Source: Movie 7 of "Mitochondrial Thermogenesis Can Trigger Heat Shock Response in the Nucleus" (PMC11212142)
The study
The authors treat cultured mammalian cells with protonophores such as FCCP, which carry protons into the mitochondrial matrix and uncouple respiration. They ask whether heat released by mitochondria affects heat shock factor 1 (HSF1), a heat-sensitive transcription factor.

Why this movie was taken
It is the last of three consecutive recordings of HEK293T cells (Movie 5, normal medium; Movie 6, FCCP medium; Movie 7, normal medium again), part of a comparison of several cell lines. The cells stably express HSF1-EGFP (green), which reports where HSF1 is and how it is distributed. The cells had just been in FCCP medium for 30 min (FCCP is used at 100 µM elsewhere in the paper). Single-panel, wide-field view by live confocal microscopy. The printed clock runs from 0 to 59 min over 48 frames; the legend says 30 min, so the exact duration is unsure. Scale bar 50 µm. The movie was identified by file order.

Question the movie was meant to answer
How does the distribution of HSF1-EGFP behave over time once FCCP medium is replaced by normal growth medium?

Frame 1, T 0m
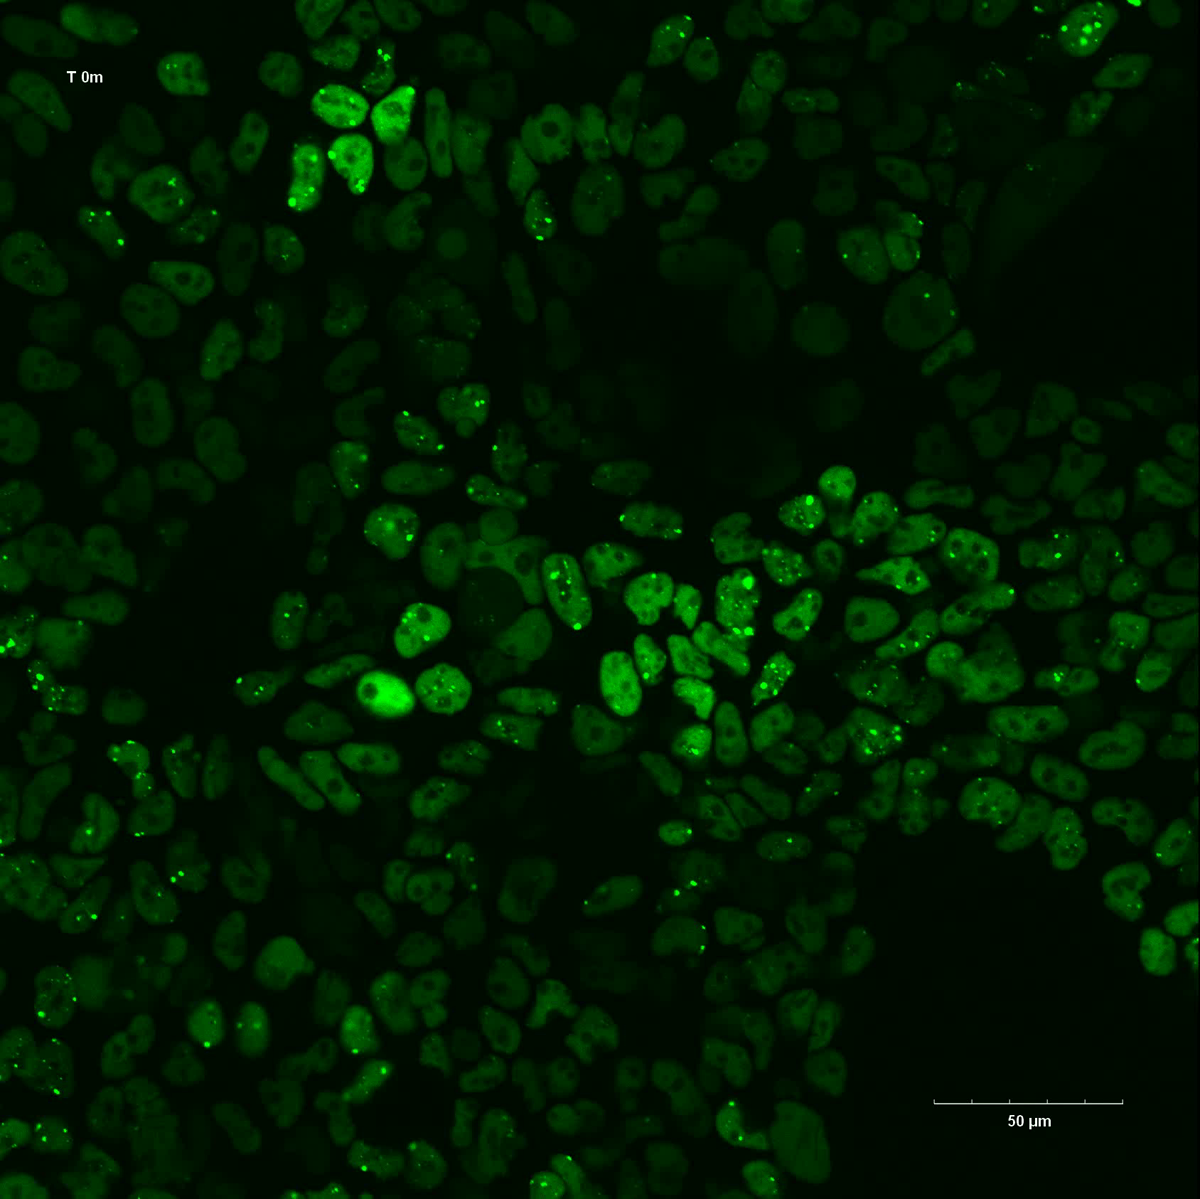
HSF1 is the cell's main switch for the heat shock response. In unstressed cells it is known to be held largely inactive by chaperones such as HSP70 and HSP90. Under proteotoxic stress it trimerizes, binds DNA and, in human cells, gathers into nuclear stress bodies, many of them at pericentromeric satellite III repeats. Here these HEK293T cells have just spent 30 min in FCCP, which lets protons re-enter the mitochondrial matrix without making ATP, so respiratory energy is released as heat.

The cells start in a stressed, mixed state. HSF1-EGFP is mostly nuclear and excluded from dark round areas that are probably nucleoli. Many nuclei hold one to a dozen or more compact foci, often at the nuclear edge, above a diffuse pool, while many neighbours remain smooth. Expression varies widely, but foci appear in dim nuclei too and some bright ones have few, so reporter level alone does not decide who forms them.

The foci are probably stress bodies, though no DNA or satellite marker confirms this. Nor can this frame separate heat from ATP loss or acidification as their cause. Normal medium now tests whether HSF1 leaves the foci once uncoupling is relieved, and how quickly.

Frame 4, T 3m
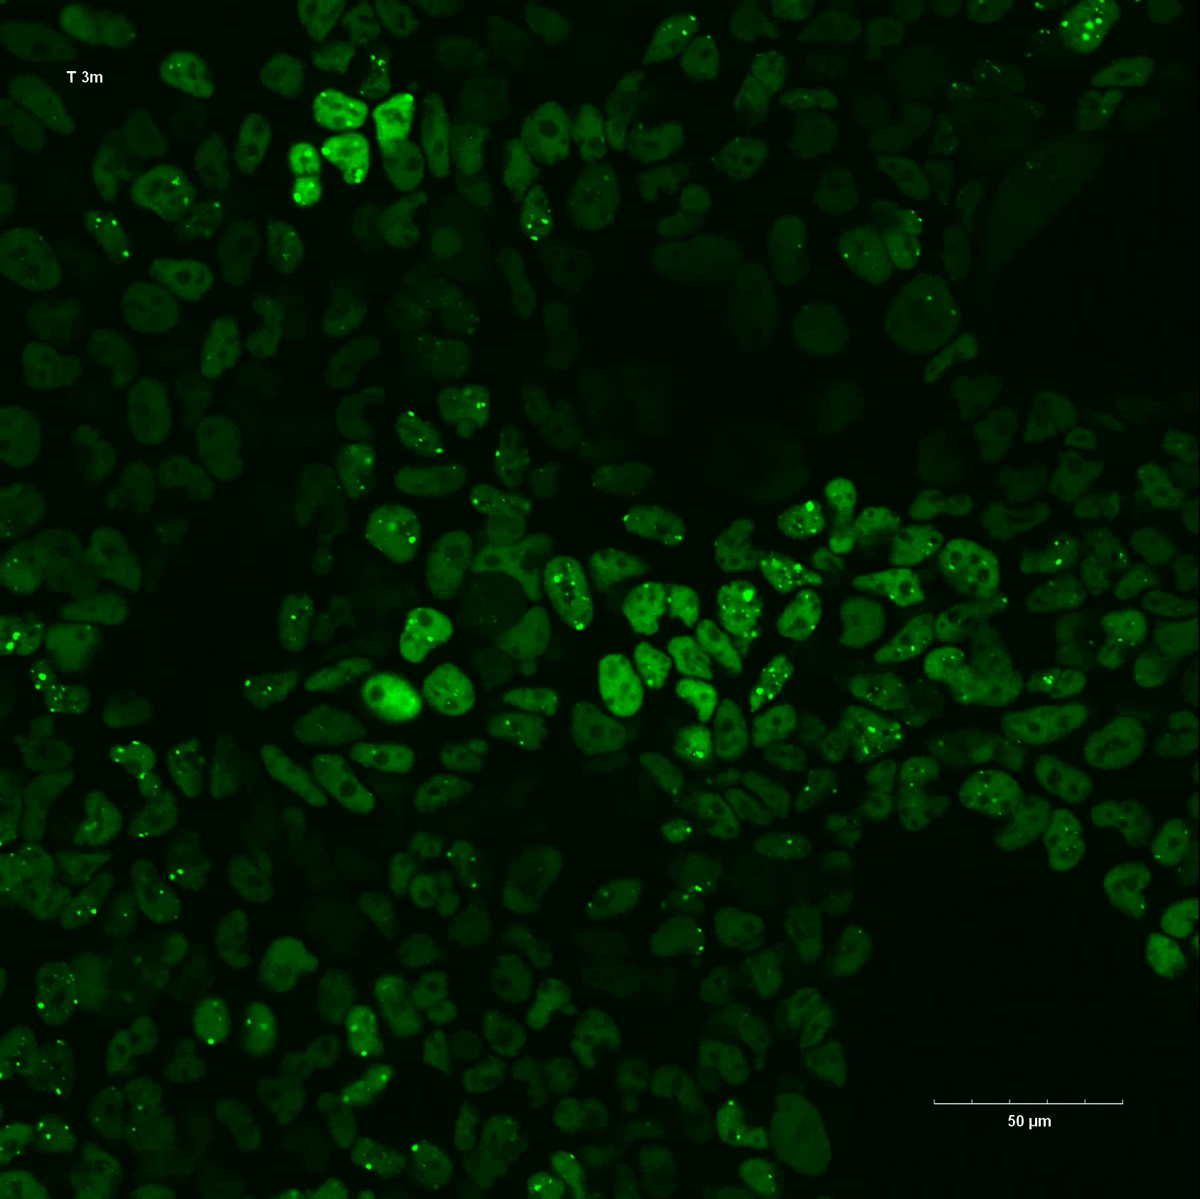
HSF1 begins to leave its foci as soon as normal medium is back: within three minutes the number of distinct foci falls by about a sixth, and a typical focus loses about a tenth of its contrast against its own nucleoplasm. In the preceding FCCP recording of this field, foci were still increasing at the end, so the direction reverses around the medium change and there is no clear lag.

The early loss is partial. The large focus in the crowded central group and many spots in dimmer nuclei persist, smooth neighbours remain smooth, and HSF1 is still nuclear and excluded from the probable nucleoli. The round nucleus beside the brightest cell has fewer and weaker spots but keeps several, and some nuclei in the bright upper cluster show fewer. Nuclei also shift and change outline, so individual spots may have left the optical section, but that would not explain a drop across the field.

So prompt a start suggests that washing out FCCP quickly weakens whatever sustains the foci, probably as mitochondria rebuild their proton gradient. This movie measures neither step.

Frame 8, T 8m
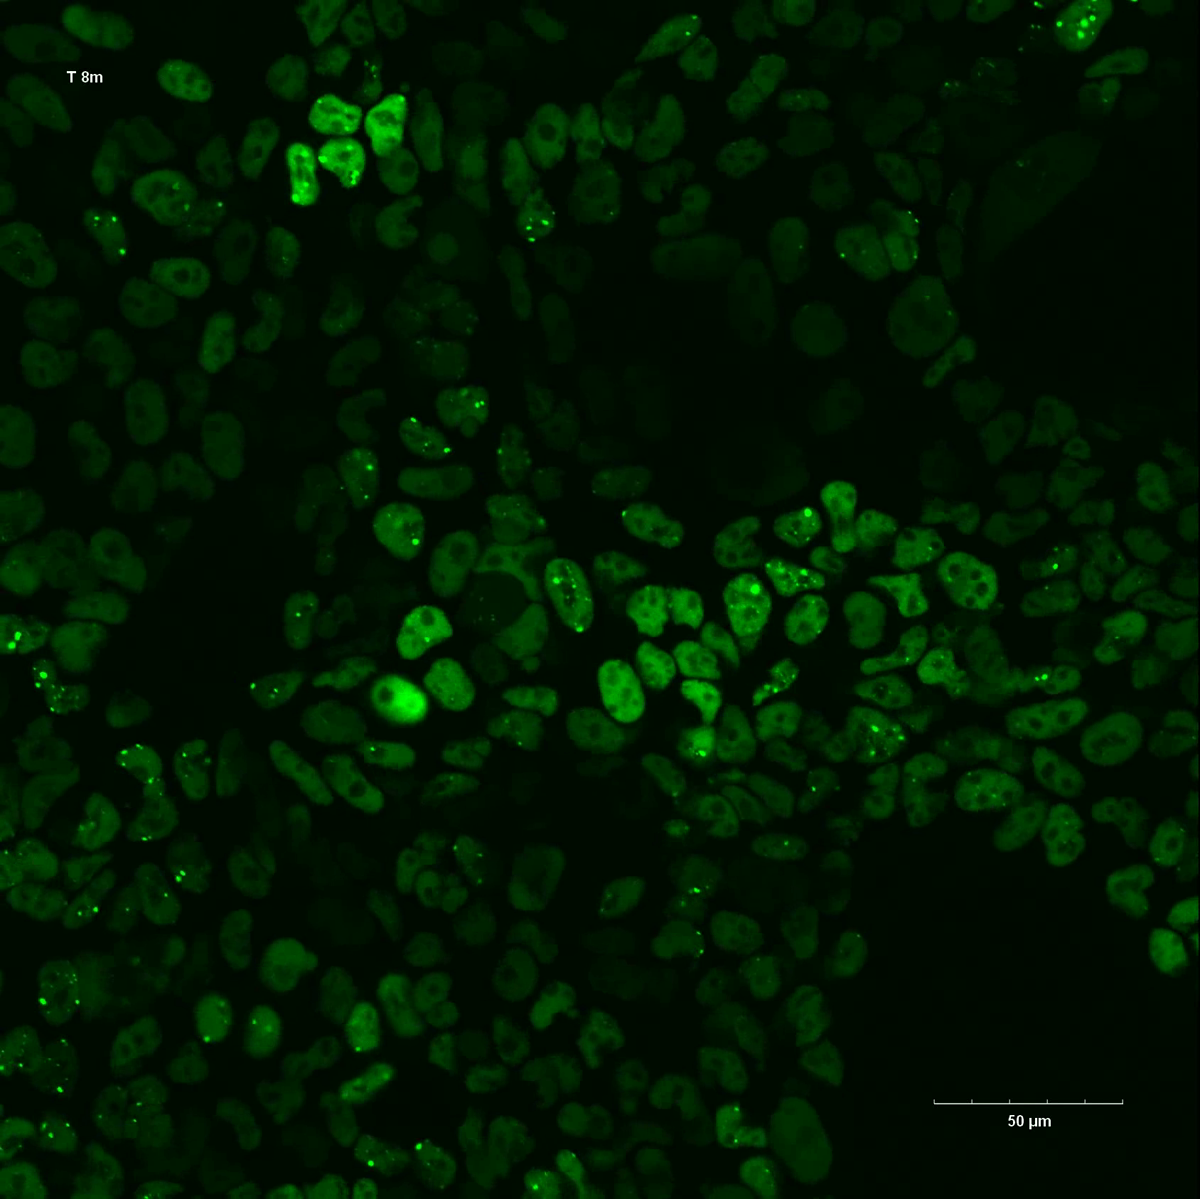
HSF1 is draining from foci of all sizes, with well over a third of the distinct foci now gone. In the crowded central group, the nucleus with the dominant focus keeps it, only slightly smaller, but loses many of the fine spots around it, and several bright nuclei to either side become smoother. The round nucleus beside the brightest cell is now nearly even. The beaded elongated nucleus nearby and many dim nuclei retain foci, so recovery is not synchronous.

Large foci lose contrast somewhat more slowly than small and medium ones, although the brightest are at the detector's ceiling, which hides part of their loss. They may simply hold more HSF1 on denser binding sites. In heat-shocked HeLa cells, HSF1 in stress bodies exchanges with a half-time of about one minute (PMC3704536). If these foci behave alike, the slower decline here probably tracks the fading stress signal rather than the time one molecule stays bound.

HSF1 stays nuclear in almost all cells, with no visible export, so the released protein probably joins the nucleoplasmic pool. Probable nucleoli remain distinct in many smoothed nuclei, which argues against defocus as the general cause, though movement could hide individual spots.

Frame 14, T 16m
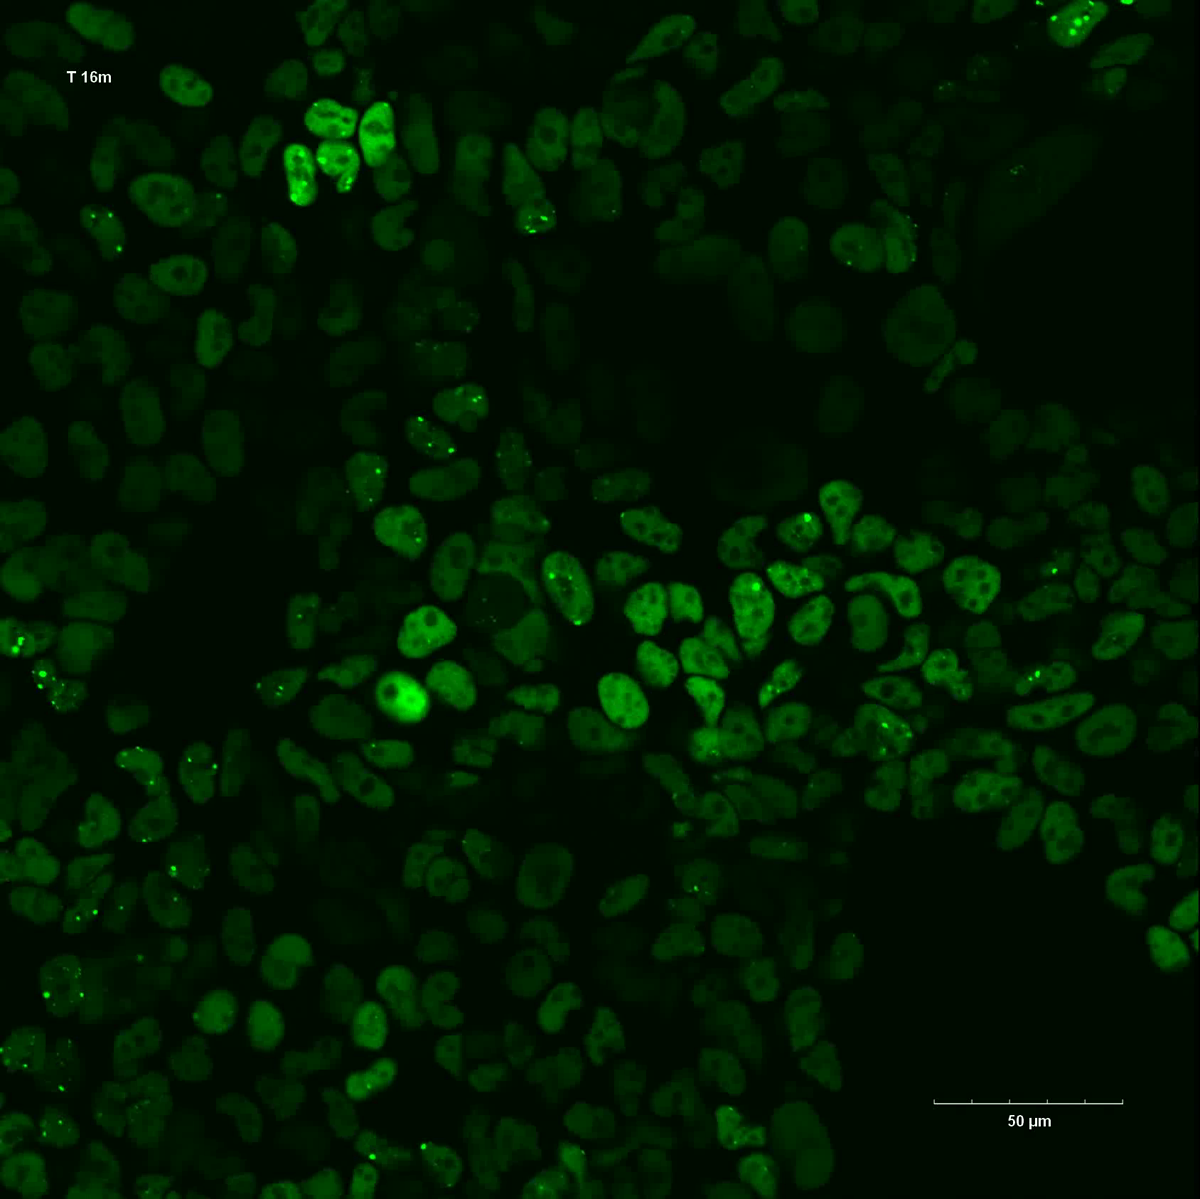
HSF1 keeps leaving its foci, and the loss now clearly reaches the largest assemblies. In the crowded central group, the dominant focus loses about a third of its excess signal and shrinks, and the fine spots around it are almost gone. The beaded elongated nucleus, which resisted until 8 min, now has fewer and fainter beads, while a small spindle-shaped nucleus nearby loses some of its spots but keeps several distinct ones. More than half of the starting foci are gone. The decline is gradual, without a synchronized step, as expected if each focus loses HSF1 by net unbinding as the stress signal falls.

Most nuclei keep a similar diffuse level, so bleaching is minor. Video compression also smooths away some fine detail in dim cells during this interval, but the loss is just as plain in bright nuclei. HSF1 stays nuclear, so dispersal rather than export still fits best.

Recovery remains uneven: the bright cell at the top edge and several cells at the left margin keep strong foci. They may have had more bound HSF1, slower mitochondrial recovery or less free chaperone; this movie cannot say which.

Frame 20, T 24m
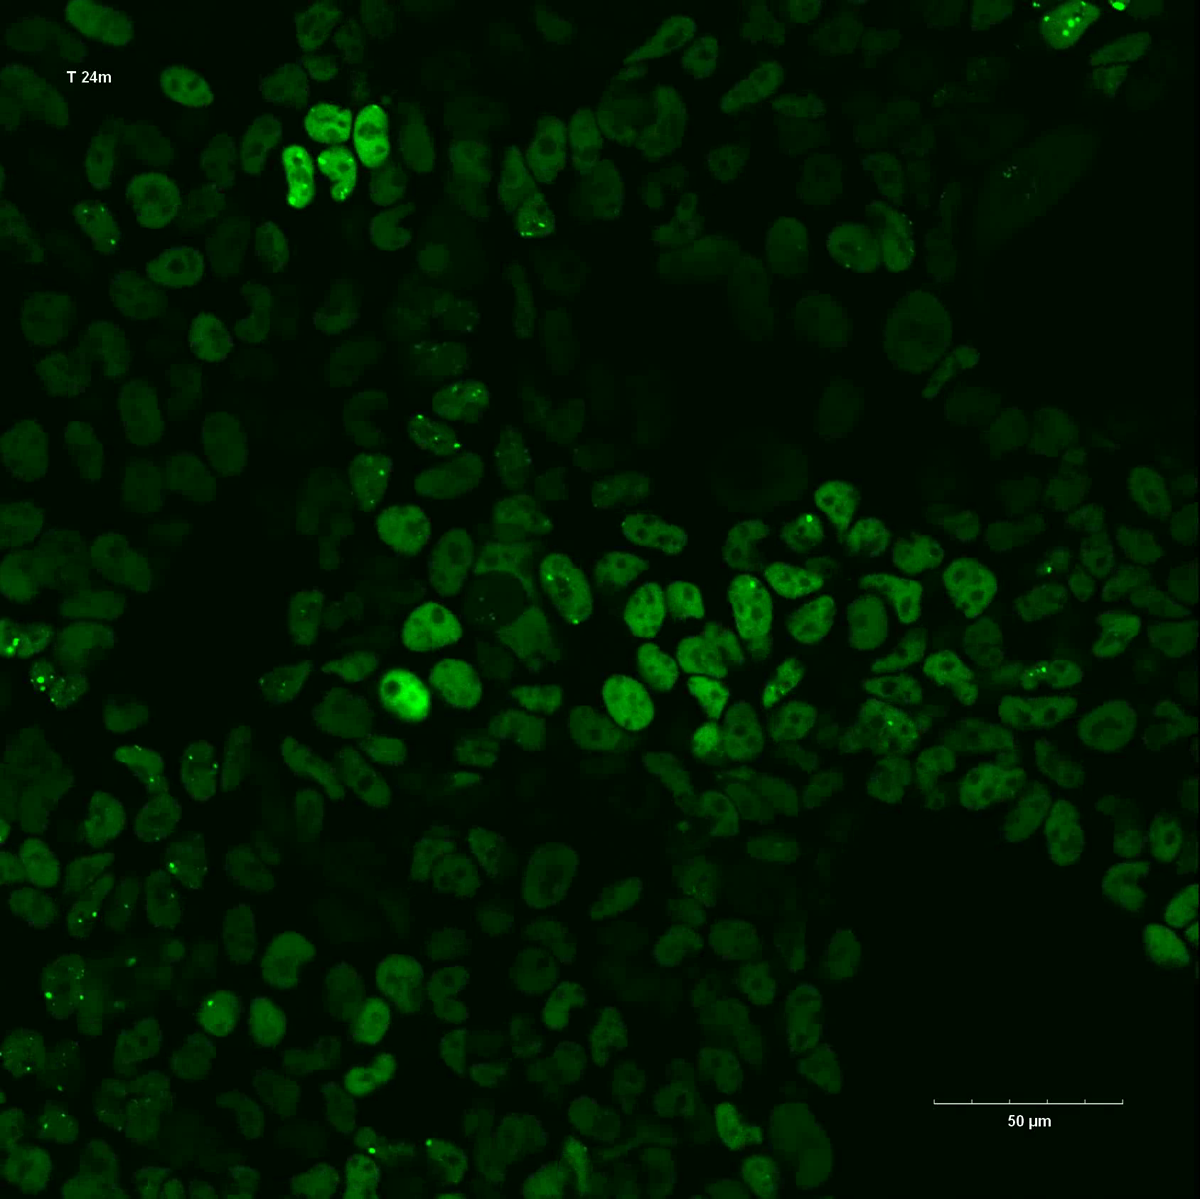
HSF1 is still leaving its foci, more slowly across the field, and the remaining foci are concentrated in a resistant minority of nuclei. The once-dominant focus in the crowded central group is an exception to the slowing: it loses most of its remaining excess signal over these eight minutes, so large assemblies empty later rather than not at all. Several dim nuclei below lose their last fine spots. The beaded elongated nucleus keeps a few weak beads and a strong tip focus, and the small spindle-shaped nucleus still holds a few distinct spots.

The bright cell at the top edge and cells along the left margin retain strong foci, in both bright and dim nuclei, so reporter level does not explain the persistence. A slow tail like this could reflect a larger starting load of HSF1 or continuing proteotoxic stress in those cells. A bright nucleus at lower left still shows a spot at its rim, as it did at 16 min but at a different position along the edge. The nucleus is probably turning with a surviving focus rather than assembling a new one.

In the large spread cell toward the upper right, whose cytoplasm holds as much HSF1 as its nucleus, the small nuclear cluster has strengthened since 8 min. HSF1 elsewhere remains nuclear, again favouring dispersal over export.

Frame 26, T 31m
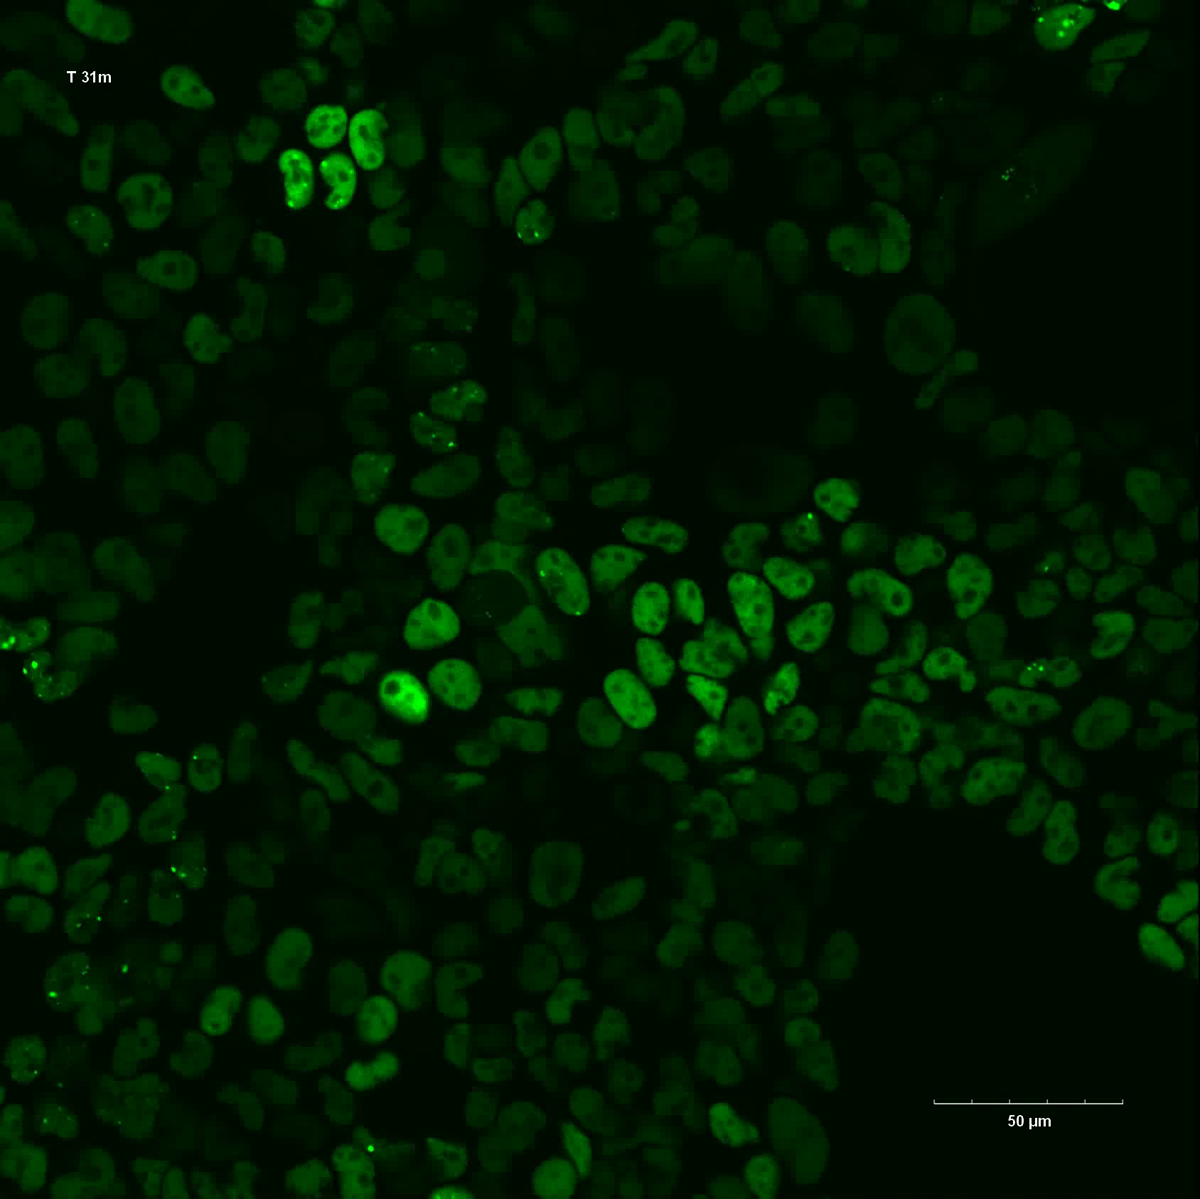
HSF1 keeps draining from its remaining foci, now including some in the resistant minority. In the crowded central group, the once-dominant focus at the tip of its tall bright nucleus fades to a trace within the first few minutes of this interval. A broad nucleus further along fades from several spots to almost none, and the cell at the top edge keeps its foci but with less contrast. Probable nucleoli stay sharp in many smoothed nuclei, so defocus is not a general explanation.

After about as long in normal medium as in FCCP, distinct foci are down by roughly four fifths and most nuclei hold diffuse HSF1, so the assemblies are largely reversible. The exceptions remain local: left-margin cells keep strong foci, and one elongated nucleus in the right part of the central group still has a row of three. These probably reflect slower recovery or a larger starting load.

The rim focus of the bright lower-left nucleus has nearly gone. Two places run the other way: the nuclear cluster in the large spread cell toward the upper right brightens, and so does an isolated point in a dim lower-left cell. They could be late assembly or movement into the optical section. HSF1 shows no shift to the cytoplasm.

